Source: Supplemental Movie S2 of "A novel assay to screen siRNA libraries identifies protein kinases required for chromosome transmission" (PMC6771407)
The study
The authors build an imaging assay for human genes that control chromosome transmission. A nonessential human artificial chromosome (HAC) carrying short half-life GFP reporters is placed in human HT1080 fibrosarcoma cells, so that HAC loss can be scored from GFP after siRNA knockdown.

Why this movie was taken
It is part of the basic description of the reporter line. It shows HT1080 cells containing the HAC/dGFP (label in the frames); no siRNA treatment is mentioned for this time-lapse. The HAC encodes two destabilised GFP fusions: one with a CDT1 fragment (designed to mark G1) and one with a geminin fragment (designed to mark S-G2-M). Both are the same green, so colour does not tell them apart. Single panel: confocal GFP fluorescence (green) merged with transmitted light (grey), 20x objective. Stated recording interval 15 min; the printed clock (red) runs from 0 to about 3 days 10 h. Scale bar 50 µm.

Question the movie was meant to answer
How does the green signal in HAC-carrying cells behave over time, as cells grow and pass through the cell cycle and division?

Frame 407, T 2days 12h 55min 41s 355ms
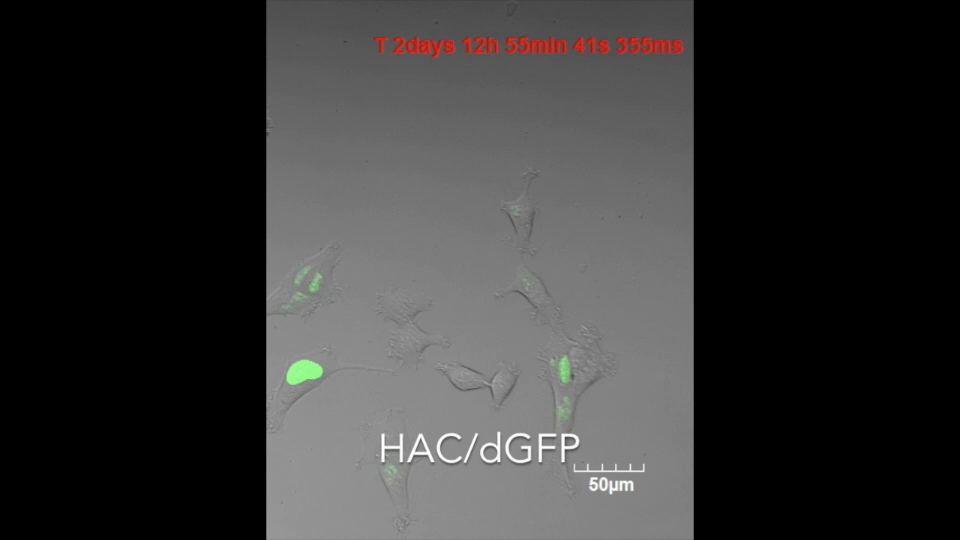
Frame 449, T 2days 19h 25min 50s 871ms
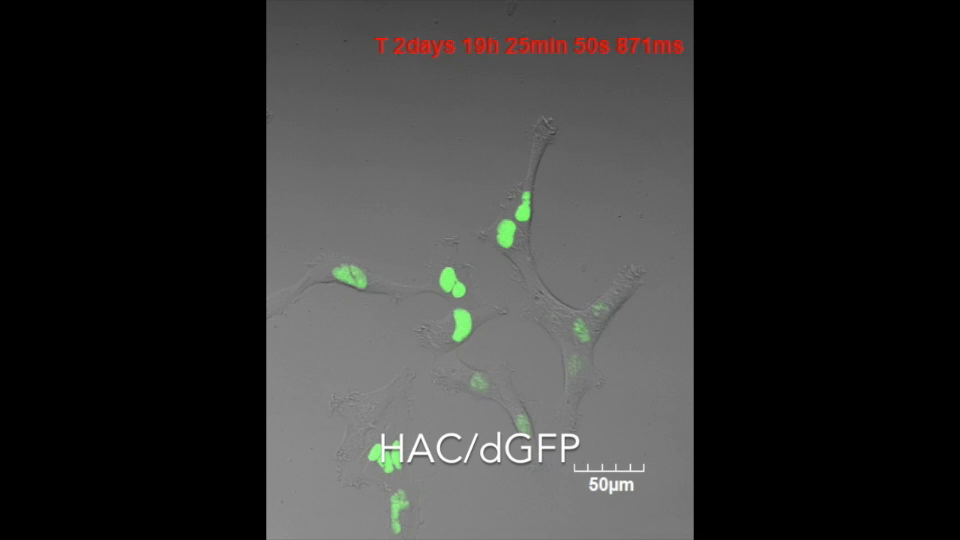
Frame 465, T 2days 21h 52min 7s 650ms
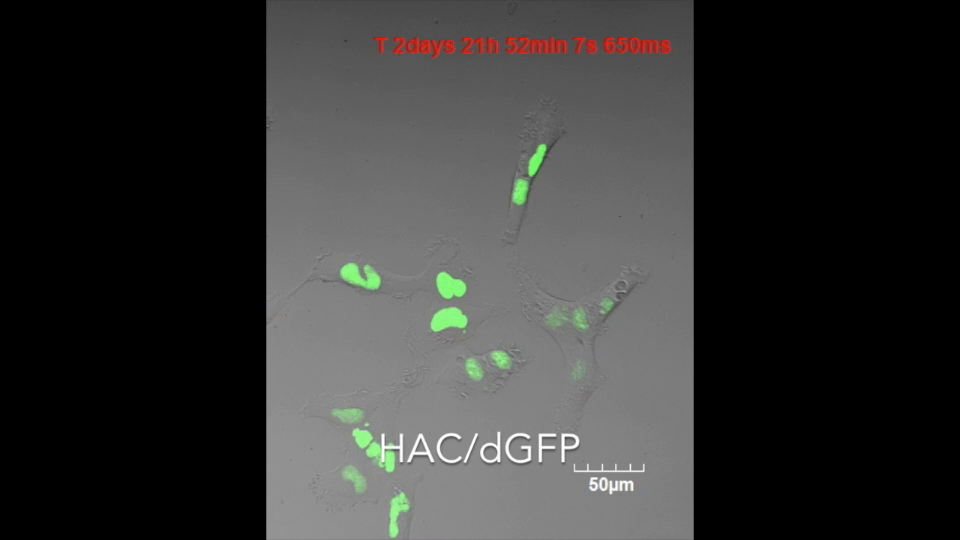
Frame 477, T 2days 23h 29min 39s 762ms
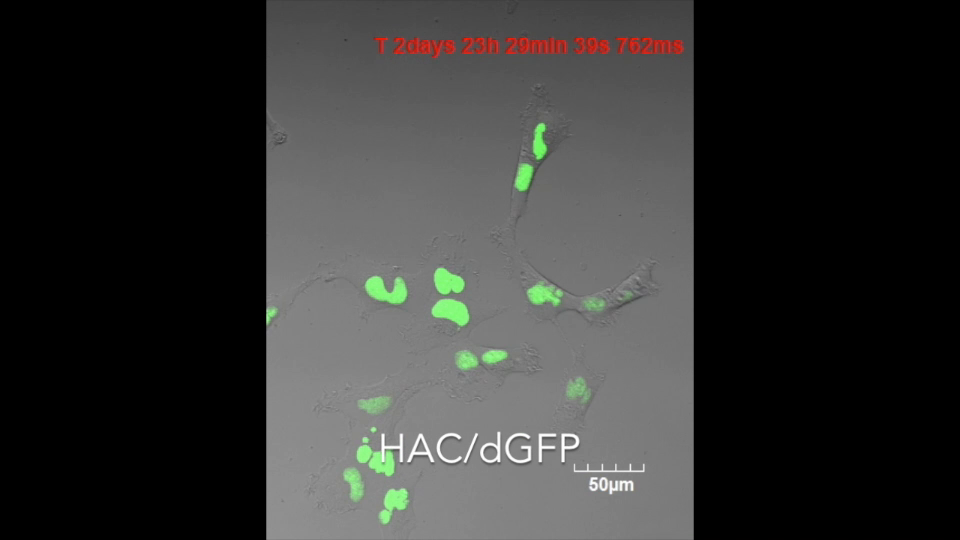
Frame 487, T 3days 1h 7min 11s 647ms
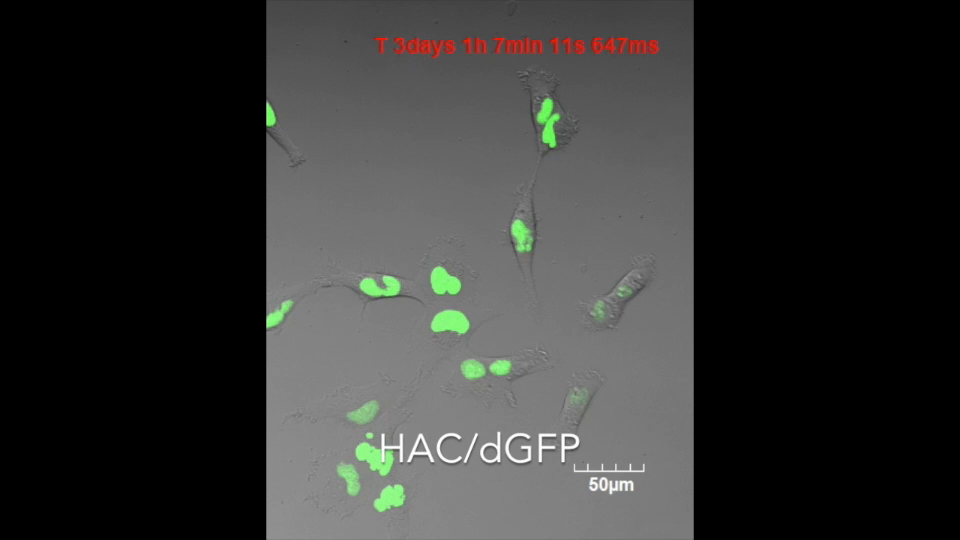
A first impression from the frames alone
Prolonged mitosis is followed by slow daughters: a possible mitotic stopwatch. Seen: the former loss candidate stayed rounded and dark for nearly 2 h with a chromosome plate, against about 1 h for neighbours. Both daughters regained GFP only after about 5 h and neither divided in the remaining 21 h or so. Other cells of the same age or younger did divide. Known: in p53-competent human cells, prolonged mitosis can trigger 53BP1-USP28-p53-p21 delay or arrest in daughters. HT1080 is generally regarded as p53 wild-type. Inference: the slow state could be memory of mitotic duration rather than HAC weakness. The mother was already weak in GFP, so inherited damage or poor expression remains possible.

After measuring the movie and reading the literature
Slow sister cells not explained by long mitosis
One cell took about two hours to divide and its two daughters then ran slowly, but an earlier cell that divided just as slowly had two daughters with normal cycles, and 8 of 12 other cells born around the same time had not divided either.

The decisive tests for a mitotic stopwatch, p21 or p53 in the daughters and loss of USP28 or 53BP1, cannot be run on this movie. What it can offer is whether long mitoses are followed by slow daughters. It holds two long mitoses, and they disagree.

The reader's long mitosis is real. The 305 unique images are 16.25 minutes apart. The mother is round at frame 392 and cleaved at 404, 1.9 h later, or 2.2 h from first retraction; 15 of 17 divisions took 0.5-1.1 h. Her daughters turned green about 5.3 h later, and 0 of 2 had divided by 21.6 h.

The other long mitosis came earlier. A cell with a lobed nucleus lost its nuclear boundary at frames 262-264 and cleaved at 277, 1.9-2.2 h. Both daughters divided on time, at 18.0 and 19.1 h, against a median of 18.6 h for 14 early cycles. One of them is the slow pair's mother.

Nor is the slow pair unusual for its time. Of 12 other cells born at frames 374-404, after mitoses of 0.5-0.8 h, 8 were undivided at 22-26 h. Among early-born cells 13 of 14 had divided by 21.6 h; among these late ones, 4 of 12 (p=0.003; post hoc, related cells). Slowing is not uniform: one cell born at 439 cycled in about 15 h.

The left slow daughter was not arrested for good. This line's green dips between its G1 and S-G2-M markers (Fig. 1B). The founder's daughters dip at 9-10 h; the left slow daughter dips at about 20 h and recovers; the right is still falling as the movie stops. A long G1 is the inference.

Two measurements speak for memory. In Movie S1, two geminin-GFP sisters took 1.35 and 1.6 h to divide, and their four daughters regained signal at about 12-17 h, against about 5 h a generation earlier. And all four granddaughters of the lobed cell were undivided, against 6 of 10 others (p=0.25), though two of the four came from a 0.5 h mitosis.

The cause of late slowing is untested. A 405 nm laser made the transmitted-light image every 15 minutes, and near-UV light can prolong division and arrest cells (PMC12738901), but dose is unstated. Inherited spontaneous damage is another ordinary route (PMC5364389). The stopwatch itself is published (PMC12550545; PMC4946878). This movie adds no sound case of it.

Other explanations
1. Mitotic stopwatch (53BP1-USP28-p53) as stated: about 14%. For: 1.9-2.2 h lies within the 60-150 min range said to lengthen G1 in RPE1 (PMC12550545); 2 of 2 sisters slow; S1's 4 daughters are late after 1.35-1.6 h mitoses. Against: 2 of 2 daughters of the equally long 262/264-277 mitosis were normal; 8 of 12 contemporaries from short mitoses were undivided. No p53 or p21 readout; HT1080 competence not established here.
2. Summed mitotic memory, or damage inherited in one line: about 12%. For: 4 of 4 granddaughters of the lobed-nucleus cell are undivided, against 6 of 10 others. Against: p=0.25, and two of the four came from a 0.5 h mitosis.
3. Weak HAC expression or partial HAC loss: about 7% for slowness. It could explain late first GFP and the dim mother, but not a late cycle; the daughters reached 79 and 72. The mother's earlier apparent loss reversed before mitosis.
4. Artefact: about 2%. The long mitosis is visible in transmitted light. First-GFP times depend on display threshold; frame duplication affects only timing resolution.

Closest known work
All opened as keyword passages, not in full.
PMC12550545: nearest. Review; in RPE1, 60-150 min mitosis lengthens G1, over 150 min arrests, and delays sum over cycles. Same: the reader's claim. Differs: other cells, measured p21, many cells. Left as new: nothing shown; only an untested spontaneous HT1080 case.
PMC4946878: centrosome loss lengthens RPE1 mitosis from about 30 to 100 min and cells stop in G1 through 53BP1, USP28, p53 and p21.
PMC11466822: review; 90-120 min mitoses give arrest, sub-threshold delays add over cycles.
PMC5364389: unperturbed RPE1; p21 from damage in the mother's S phase varies daughter G1, sisters correlate (G1 length R=0.53). Slow sister pairs need no long mitosis.
PMC12738901: near-UV light prolongs mitosis and raises arrested cells (CHO, HeLa). PMC10620154: 488 nm light prolongs RPE1 mitosis. Neither tests this microscope's dose.
PMC12815461: no mention of HT1080.

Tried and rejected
General association of mitotic length with daughter cycle: only 2 of 17 mitoses are long, and they disagree (2/2 against 0/2 daughters divided, p=0.33).
'Others of the same age divided': 4 of 12 did.
Permanent arrest: rejected for the left daughter only; the right is still falling at the end.
Late first GFP as unique to the pair: rejected by eye; the daughters of the division at 494, a mitosis of about 0.8 h, are also first green after about 5 h.
S1 as support for slowing after ordinary mitosis: withdrawn on re-timing, since those mitoses took 1.35-1.6 h.
Automatic traces of the 385, 374 and 397 cells jumped between neighbours and were not used for timing.
The cell dividing at 494 is assigned to the 374 pair with moderate confidence; giving it to the 397 pair leaves 4 of 12 unchanged, but would make 4 of 4 slow granddaughters 3 of 4.
HT1080-specific stopwatch paper: not found.

